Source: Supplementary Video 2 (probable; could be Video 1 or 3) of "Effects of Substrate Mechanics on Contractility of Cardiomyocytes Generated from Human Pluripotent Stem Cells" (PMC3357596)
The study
The authors seed dissociated neonatal rat cardiomyocytes, or cardiomyocytes made from human pluripotent stem cells (H9 embryonic or 19-9-11 induced), on fibronectin-coated polyacrylamide gels of 4.4–99.7 kPa and measure contraction stress by traction force microscopy.

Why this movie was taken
It is an example of the raw recordings used for the stress measurements, made about 24 h after seeding. Which cell type and gel stiffness are shown is not stated. A single panel merges transmitted light (grey, cells) with green fluorescent beads, 0.72 µm wide, fixed in one plane at the top of the gel as markers of gel deformation. Confocal microscope, 20x objective, 37°C. The methods give 3.75 frames per second for about 5 s without drug, which fits the 19 frames here. The scale bar length is not stated for this file.

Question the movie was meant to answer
Do the cell outline and the beads change position during the recording, and if so where, when and in which direction?

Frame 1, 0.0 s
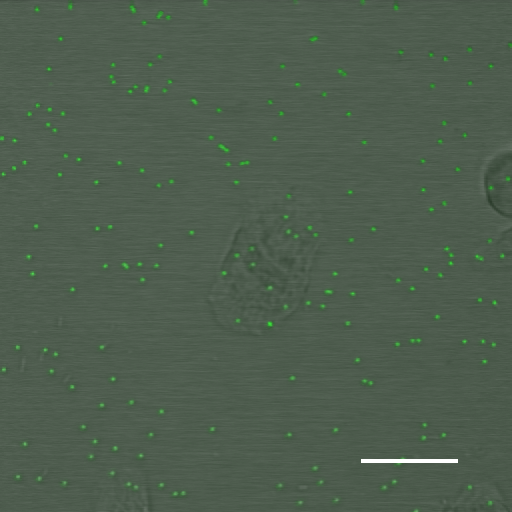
A single cardiomyocyte has attached to and spread over a fibronectin-coated polyacrylamide gel, probably through integrin adhesions that link its myofibrils to the elastic surface. In cardiomyocytes generally, each action potential lets calcium in through L-type channels, which triggers further release from the sarcoplasmic reticulum. Calcium binding to troponin then allows myosin to pull on actin and shorten the sarcomeres. Adhesions pass that force to the gel, which should be drawn inward under the cell and spring back as calcium is pumped away. The beads fixed in the gel's top plane report this strain, and with a known stiffness their displacement gives contraction stress. The experiment asks whether the outline and beads move, and in which direction.

Here the cell is flat and broadly elongated, with a thin, low-contrast margin and a granular, ridged interior, consistent with about a day of spreading. It touches no neighbour: a rounded cell that seems to have spread little and two more cells cut off by the edge of the field all lie well away, so nearby bead movement can be attributed mainly to this cell. Beads lie beneath the cell body, near its edges and on bare gel, the distant ones serving as a reference. One frame cannot show whether the cell is relaxed or partly contracted, and sarcomere striations are not resolved, so its contractile state remains open.

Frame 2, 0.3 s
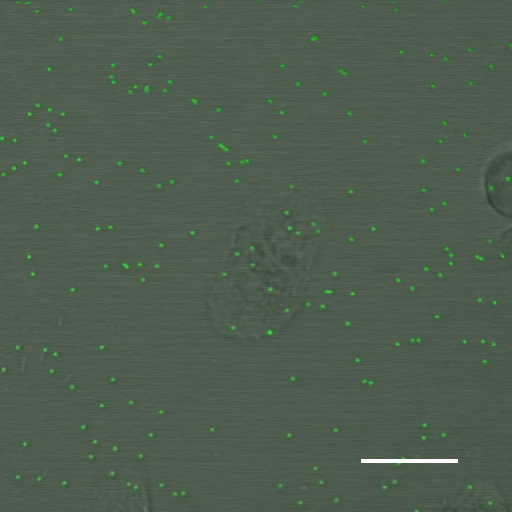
The cardiomyocyte is relaxing, so it was probably already contracted when the recording began, which answers the earlier open question about its state. Beads under both ends move outward along the cell's long axis, in opposite directions, and the margin at the broad end advances with them. Beads near the middle barely shift and distant beads stay put, so this is neither stage drift nor the cell crawling. Beads on bare gel just beyond the narrow end move outward too, by less, as expected when strain fades with distance through an elastic sheet.

Sideways movement is smaller, which suggests that the myofibrils pull mainly along the long axis, with the strongest force transfer near the ends. It is not negligible: beads at the narrow end's flank and at one corner of the broad end recoil obliquely, as if some of the pull converges from the cell's edges. The dark flank outline also softens, probably because the cell thins as it lengthens. Underneath, calcium is presumably being pumped back into the sarcoplasmic reticulum, cross-bridges detach, and the stretched gel recoils. Later frames must show whether this is the full resting length.

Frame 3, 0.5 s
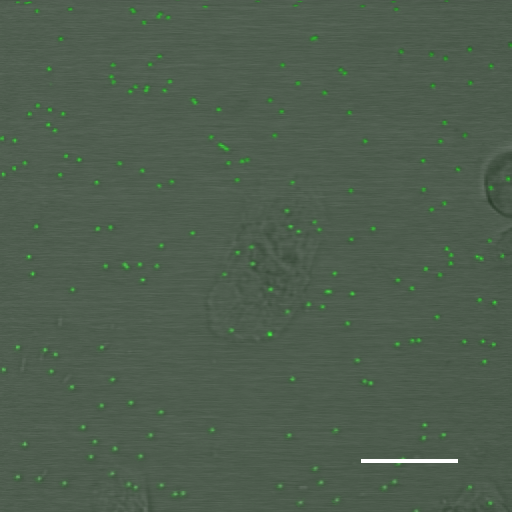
The cardiomyocyte is still relaxing, so it had not reached resting length in the last frame. Beads under its two ends keep separating along the long axis, while those nearest the middle shift least, and the broad margin moves outward again. This is what falling tension between two sets of adhesions should produce: as calcium is presumably cleared and cross-bridges let go, the elastic gel recoils and helps re-lengthen the cell.

The largest shift is again in a bead at the narrow tip, where a very faint margin suggests a thin extension of the cell, so that bead is probably under or right beside an adhesion. Traction may be concentrated at this tip and spread over more adhesions at the broad end, though its lead over the broad-end beads is modest and bead motion alone does not give local force. Bare-gel beads beyond the tip move outward slightly and remote ones hold still, so the recoil remains local.

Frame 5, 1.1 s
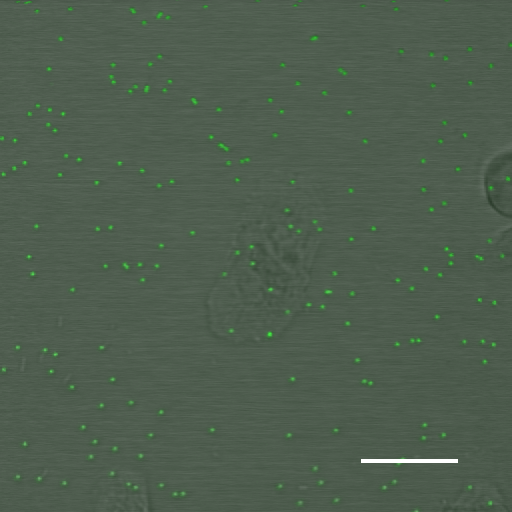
The cardiomyocyte has almost finished relaxing and is settling into diastole. The remaining bead movement is still outward along the long axis at both ends, but it is small: only a few per cent of the recoil already seen, though still clearly above the jitter of remote beads. What there is comes mostly in the first half of the interval, then the beads hold nearly still, and the broad margin scarcely advances. Relaxation has therefore slowed sharply since the earlier recoil, as expected when few cross-bridges remain attached and little elastic energy is left in the gel.

Underneath, calcium is probably near its diastolic level, after reuptake by the sarcoplasmic reticulum and export by the sodium–calcium exchanger. This near-plateau is a plausible relaxed reference for measuring beat stress. It need not mean zero force, because steady tension carried by the adhesions would leave the beads equally still. The cell does not start another contraction here.

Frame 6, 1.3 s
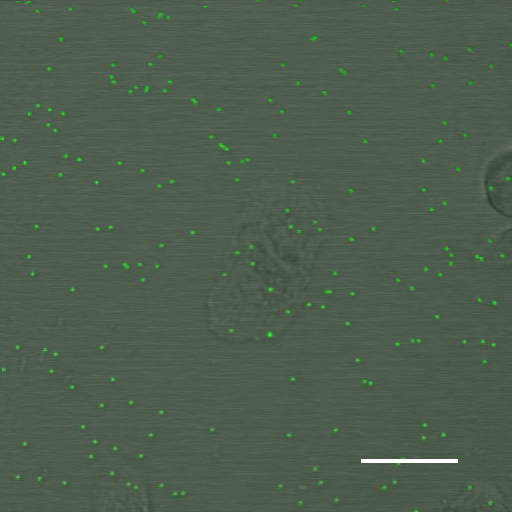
The cardiomyocyte is in diastole: it has stopped lengthening and has not begun another beat. The beads under the narrow tip, the middle and the broad end hold their positions to within the jitter also seen in distant beads, and the broad margin stays where it was. The gel is therefore in mechanical balance with the cell, supporting the last interval as a relaxed reference. Calcium is probably low and few cross-bridges are cycling, though constant resting tension would go undetected.

A faint arched rim around the narrow tip encloses the tip bead, which strengthens the view that this bead lies beneath a thin extension of the cell. The rim and the internal ridges hold their places and contrast, so there is no sign of new spreading or of sarcomere shortening.

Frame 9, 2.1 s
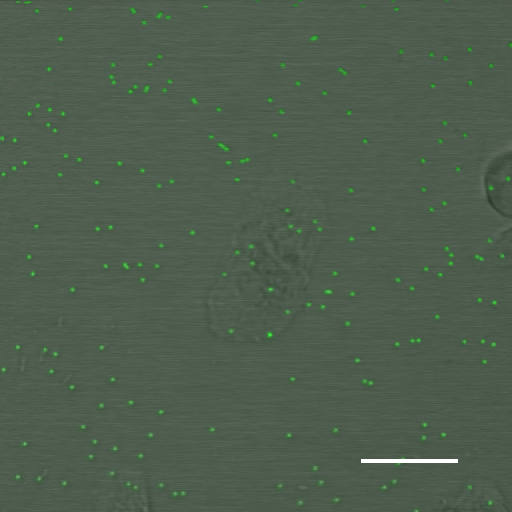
The cardiomyocyte stays in diastole, with no new beat. Beads under the narrow tip, middle and broad end hold their places to within the jitter of remote beads, and the broad margin does not move. Mechanical rest has now lasted about a second, which strengthens the case for using it as the relaxed reference.

The pause also limits the beat rate: the cell was already relaxing near the start and has not contracted since, so this beat-to-beat interval exceeds about 2 s, or fewer than about 30 beats per minute if the rhythm is regular. Calcium probably remains too low to recruit many cross-bridges. Electrically the cell need not be idle: in spontaneously beating immature cardiomyocytes, pacemaker currents and sodium–calcium exchange can slowly depolarise the membrane before the next action potential, without moving the beads; in human stem-cell-derived cells, calcium released in diastole drives part of that exchanger current (PMC4586503). Whether this cell is self-paced is not stated.

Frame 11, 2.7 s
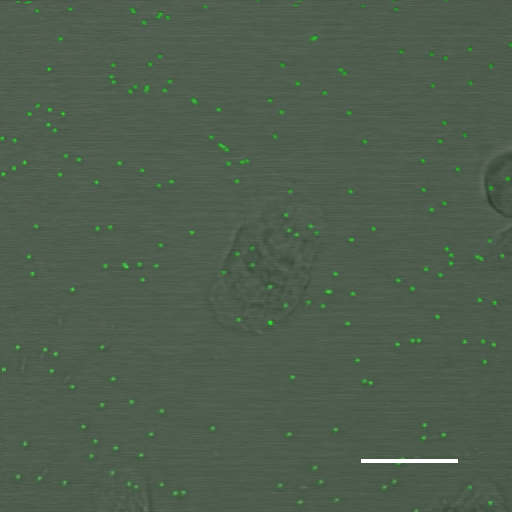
The cardiomyocyte has begun a new contraction. It was still at rest about one frame ago, then shortened abruptly, so this systolic rise takes less than about 0.3 s and is faster than the earlier relaxation. Beads under the narrow tip and the broad end have moved toward each other along the long axis, leaving the gel between them about 14% shorter than at rest, and the broad margin has drawn in. Beads near the middle shift far less, and bare-gel beads beyond each end follow inward only slightly, so the cell is pinching the gel between its ends rather than sliding.

Calcium released from the sarcoplasmic reticulum has presumably activated many cross-bridges together. The flank outline darkens again, probably because the cell thickens as it shortens. A broad-end bead and those at the narrow end's flank also move obliquely, suggesting that myofibrils converge from the wider edges. The broad-end beads are displaced somewhat more than the tip bead here, which weakens my earlier idea that traction is concentrated at the tip. Beat onsets are now more than about 2.4 s apart; peak shortening is not yet established.

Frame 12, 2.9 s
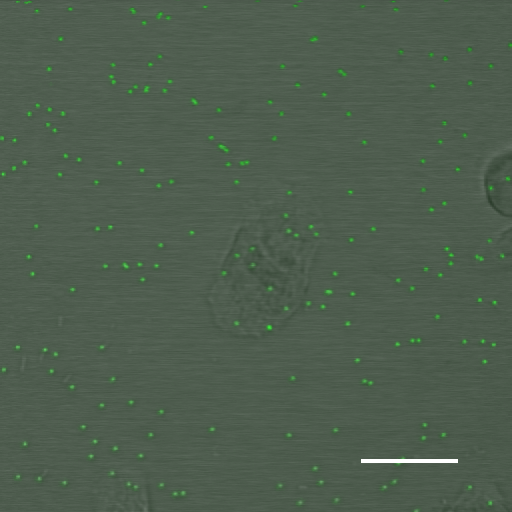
The cardiomyocyte has passed peak shortening at its broad end and is relaxing there, while beads at its narrow end are recorded a little further inward than before. Broad-end beads move outward along the long axis, recovering more than a third of their displacement, and the margin advances with them. This movement fades toward the middle, as expected when the stretched gel recoils. The tip bead instead shifts inward by about another eighth, well above the jitter, and bare-gel beads beyond the tip, which had barely moved in the last frame, now reach most or all of their inward pull. The broad end's peak therefore fell near the last frame, somewhere between the resting frame before it and now.

This offset need not mean the two ends relax separately. If the confocal scans line by line from the tip's side, it samples the tip earlier in the beat, perhaps by under a tenth of a second. The gel supports this: the further out beads lie beyond the tip, the later in the beat they seem to move, while gel beyond the broad end is the furthest ahead in recoil. A delay spreading outward from the cell would make both sides lag. A small real lag, from uneven calcium decline or different local loads, is possible but not needed.

Calcium is presumably being pumped back into the sarcoplasmic reticulum, so cross-bridges are detaching. The flank outline remains fairly distinct, consistent with a cell still partly shortened and thickened.

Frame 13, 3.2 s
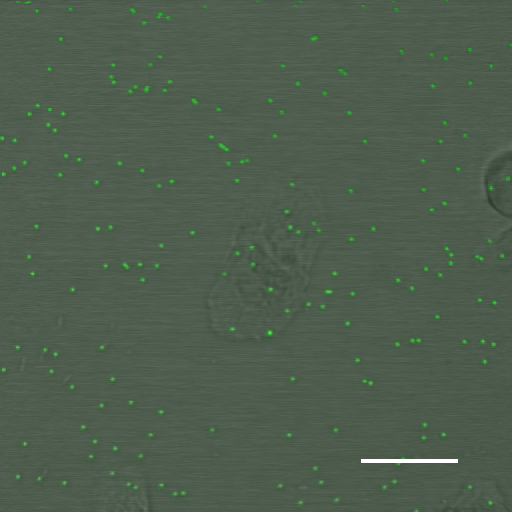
The cardiomyocyte is now relaxing along its whole length: the narrow end, which had not let go in the last frame, has released. Tip beads move outward along the long axis while broad-end beads move the opposite way. Beads near the middle hardly shift, and the broad margin advances. The broad-end bead that was drawn in obliquely swings back out along a similar line, as expected if the elastic gel retraces its path as the converging pull fades.

The tip bead makes the largest shift, and bare-gel beads beyond it follow by less. This need not mean stronger traction there, because the broad end had already recovered part of its displacement. Recoil at the tip within one frame of the broad end is consistent with a single twitch sampled at different moments, though a small real lag remains possible.

Calcium is presumably falling and cross-bridges detaching. The flank outline softens and the tip's faint rim moves back outward with the beads, probably as the cell flattens and re-extends. Whether it has reached resting length is still open.

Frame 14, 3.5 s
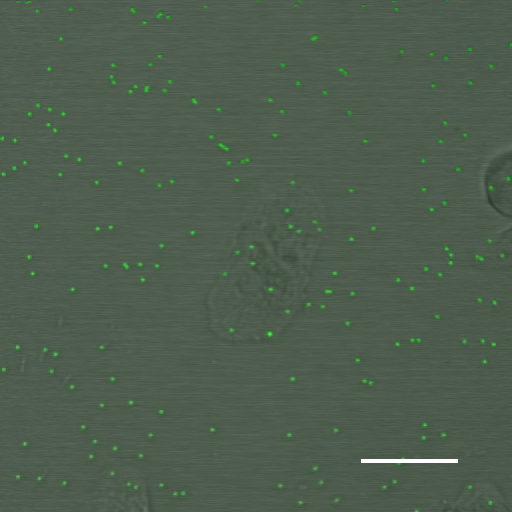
The cardiomyocyte is still relaxing, so it had not reached resting length in the last frame. Beads under the narrow tip and the broad end keep moving apart along the long axis. Their outward shift shrinks to almost nothing near the middle, and the broad margin edges forward. The oblique broad-end bead continues outward along its earlier line, supporting elastic recoil along the same converging pull.

The steps are small but exceed the jitter of remote beads. Release has now continued for at least about half a second after the peak, against a rise of less than about 0.3 s. That asymmetry fits twitch physiology: calcium release is abrupt, whereas reuptake and cross-bridge detachment are gradual, and here the gel's recoil probably helps re-extend the cell.

This stage resembles the relaxation at 0.3–0.5 s, suggesting a beat interval near 3 s, or roughly 20 beats per minute, though one interval cannot establish regularity.

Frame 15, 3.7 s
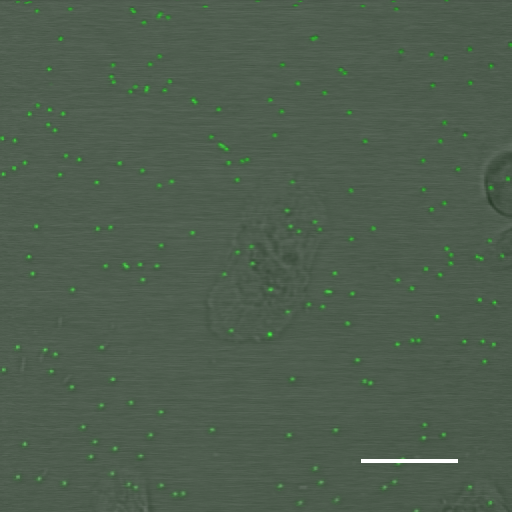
The cardiomyocyte has almost finished relaxing and is returning to diastole. Beads under the narrow tip and the broad end still move outward very slightly, most consistently at the broad end, by only a few per cent of the twitch, and the broad margin nearly holds its place. The recoil that was larger in the last interval has therefore almost decayed within about a second of the peak, much as the earlier relaxation faded into its plateau.

Few cross-bridges probably remain attached, with calcium near its diastolic level, so the gel has little stored strain left to return. This supports a repeatable cycle in which the adhesions hold and the gel behaves elastically, though only a comparison with the earlier rest positions would show full recovery.

Internal ridges and a rounded dark structure beside them settle back with the gel, giving no sign of renewed contraction.

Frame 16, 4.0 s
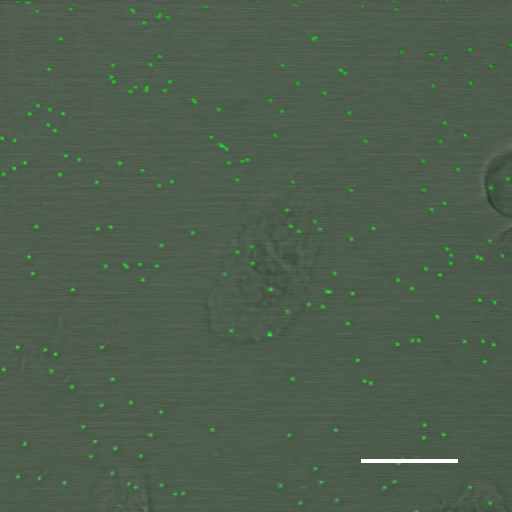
The cardiomyocyte has settled into diastole again, without starting another beat. Beads under the narrow tip and the broad end show at most a last trace of outward movement, those near the middle hold still, and the broad margin stays in place. The recoil is therefore effectively over by now, about 1.6 s after the cell's last resting frame. The cell and gel are back in mechanical balance, giving a second relaxed plateau to compare with the one before the contraction.

Calcium is probably near its diastolic level, with few cross-bridges cycling, while the adhesions hold the extended shape and may still carry a steady tension that bead stillness cannot reveal. If the roughly 3 s interval suggested earlier repeats, the next contraction would begin after about 5 s, so quiet here is expected rather than a sign of failing excitation.

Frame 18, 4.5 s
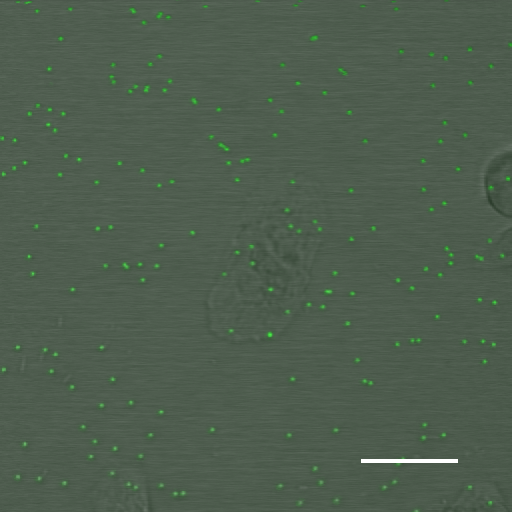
The cardiomyocyte remains in diastole and does not start another beat. Beads under the narrow tip, the middle and the broad end keep their places to within the jitter of remote beads, and the broad margin does not move. Mechanical rest has now lasted at least half a second. The absence of slow continuing drift suggests that the gel recoiled elastically rather than creeping, and that the adhesions are not slipping detectably.

During such a pause, cardiomyocytes generally finish refilling the sarcoplasmic reticulum while L-type channels and release channels recover, preparing a full calcium release for the next beat; none of this is visible here. The quiet still fits an interval near 3 s, but a recording of about 5 s may end before the next contraction could test it.

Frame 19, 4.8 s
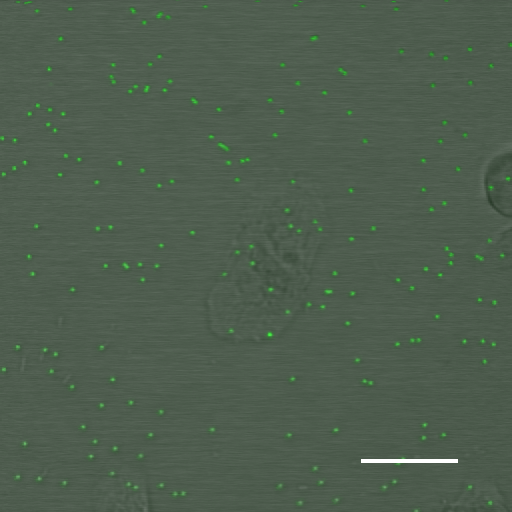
The cardiomyocyte is still in diastole as the recording ends, with no second contraction. Beads under the narrow tip, the middle and the broad end stay within the jitter of remote beads, and the broad margin holds its place. Mechanical rest has now lasted about a second. More than 2 s have passed since the last beat began, which fits the suggested interval near 3 s but cannot test its regularity.

The approximately 5 s recording therefore captures the end of one relaxation and one complete twitch. During the twitch, both ends drew inward along the long axis and then recoiled more slowly, while the middle and the distant gel stayed nearly still. That pattern points to myofibrils pulling mainly between adhesions at the two ends against an elastic gel. Calcium is probably low now, with few cross-bridges cycling. Steady resting tension remains undetectable without a cell-free reference, and converting the twitch displacement to stress needs the unstated gel stiffness.

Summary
A cardiomyocyte anchored to an elastic gel converts each twitch into measurable strain. In cardiomyocytes generally, calcium release activates cross-bridges, adhesions pass their pull to the substrate, and the gel recoils as calcium is cleared. Calcium and myofibrils were not imaged here.

At 0.0 s the cell was already shortened, with the gel between its ends about 16% shorter than at rest. It re-lengthened mostly by 0.5 s, reached a plateau by about 1.1 s and rested until just before 2.7 s. It then contracted within one frame interval (about 0.3 s), shortening the gel by about 14%. At 2.9 s the broad end was already releasing while the narrow end was still recorded near its most inward position, an offset that line-by-line scanning can explain. At 3.2 s both ends were releasing, relaxation was nearly complete by 3.7 s, and the cell rested from 4.0 s to 4.8 s.

The rest positions at 1.1, 4.0 and 4.8 s match within jitter. This settles an earlier doubt: the gel recovered elastically and the adhesions did not slip detectably. Similar relaxation phases suggest beats slightly under 3 s apart, but one interval cannot establish rhythm.

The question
Yes: the movie answers where and in which direction clearly, and when to within a frame. During contraction, beads under the narrow tip and broad end move toward the middle and the broad margin draws in. During relaxation they reverse. Beads near the middle shift least, bare gel follows weakly out to about half a cell length from the ends, and remote beads stay still.

Comparing 0.0 with 1.1 s shows the outward recoil, 2.7 s the inward pull, 2.9 with 3.7 s the second recoil, and 1.1–2.4 s and 4.0–4.8 s the rest. Movement is mainly axial, but beads at the narrow end's flank and one at the broad end move obliquely. The tip's faint rim draws in and returns too, though too poorly resolved for precise tracking. Stress cannot be derived without the gel stiffness and scale.

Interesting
The tip bead lies about a third farther from rest at 0.0 s than at 2.9 s, its most inward sampled position in the second beat. Broad-end beads show the opposite, lying about a tenth farther from rest at 2.7 s than at 0.0 s. A stronger first beat would not do this, so the tip's peak probably fell between frames in the second beat and any single frame may underestimate stress. I am moderately confident; faster recording over many beats would show whether strength also varies.

Strain seems to reach somewhat farther beyond the narrow tip than beyond the broad end: at similar distances, taking each bead at its most displaced, bare gel shifts one and a half to two times as much past the tip. The tip bead's largest displacement exceeds that of the broad-end beads by only about a tenth, so concentrated traction there is at most weakly supported. Few beads and scan timing limit this. Denser beads, traction maps and vinculin staining would test it.

A rounded dark structure inside the cell shifts toward the tip as the cell relaxes and, between 2.9 and 3.7 s, moves about as far sideways as lengthwise, more sideways than nearby beads; the ridge beside it moves similarly. It could be a nucleus or vacuole carried by the myofibrils. My confidence is low because focus changes affect it. A live nuclear dye and z-stacks would help.

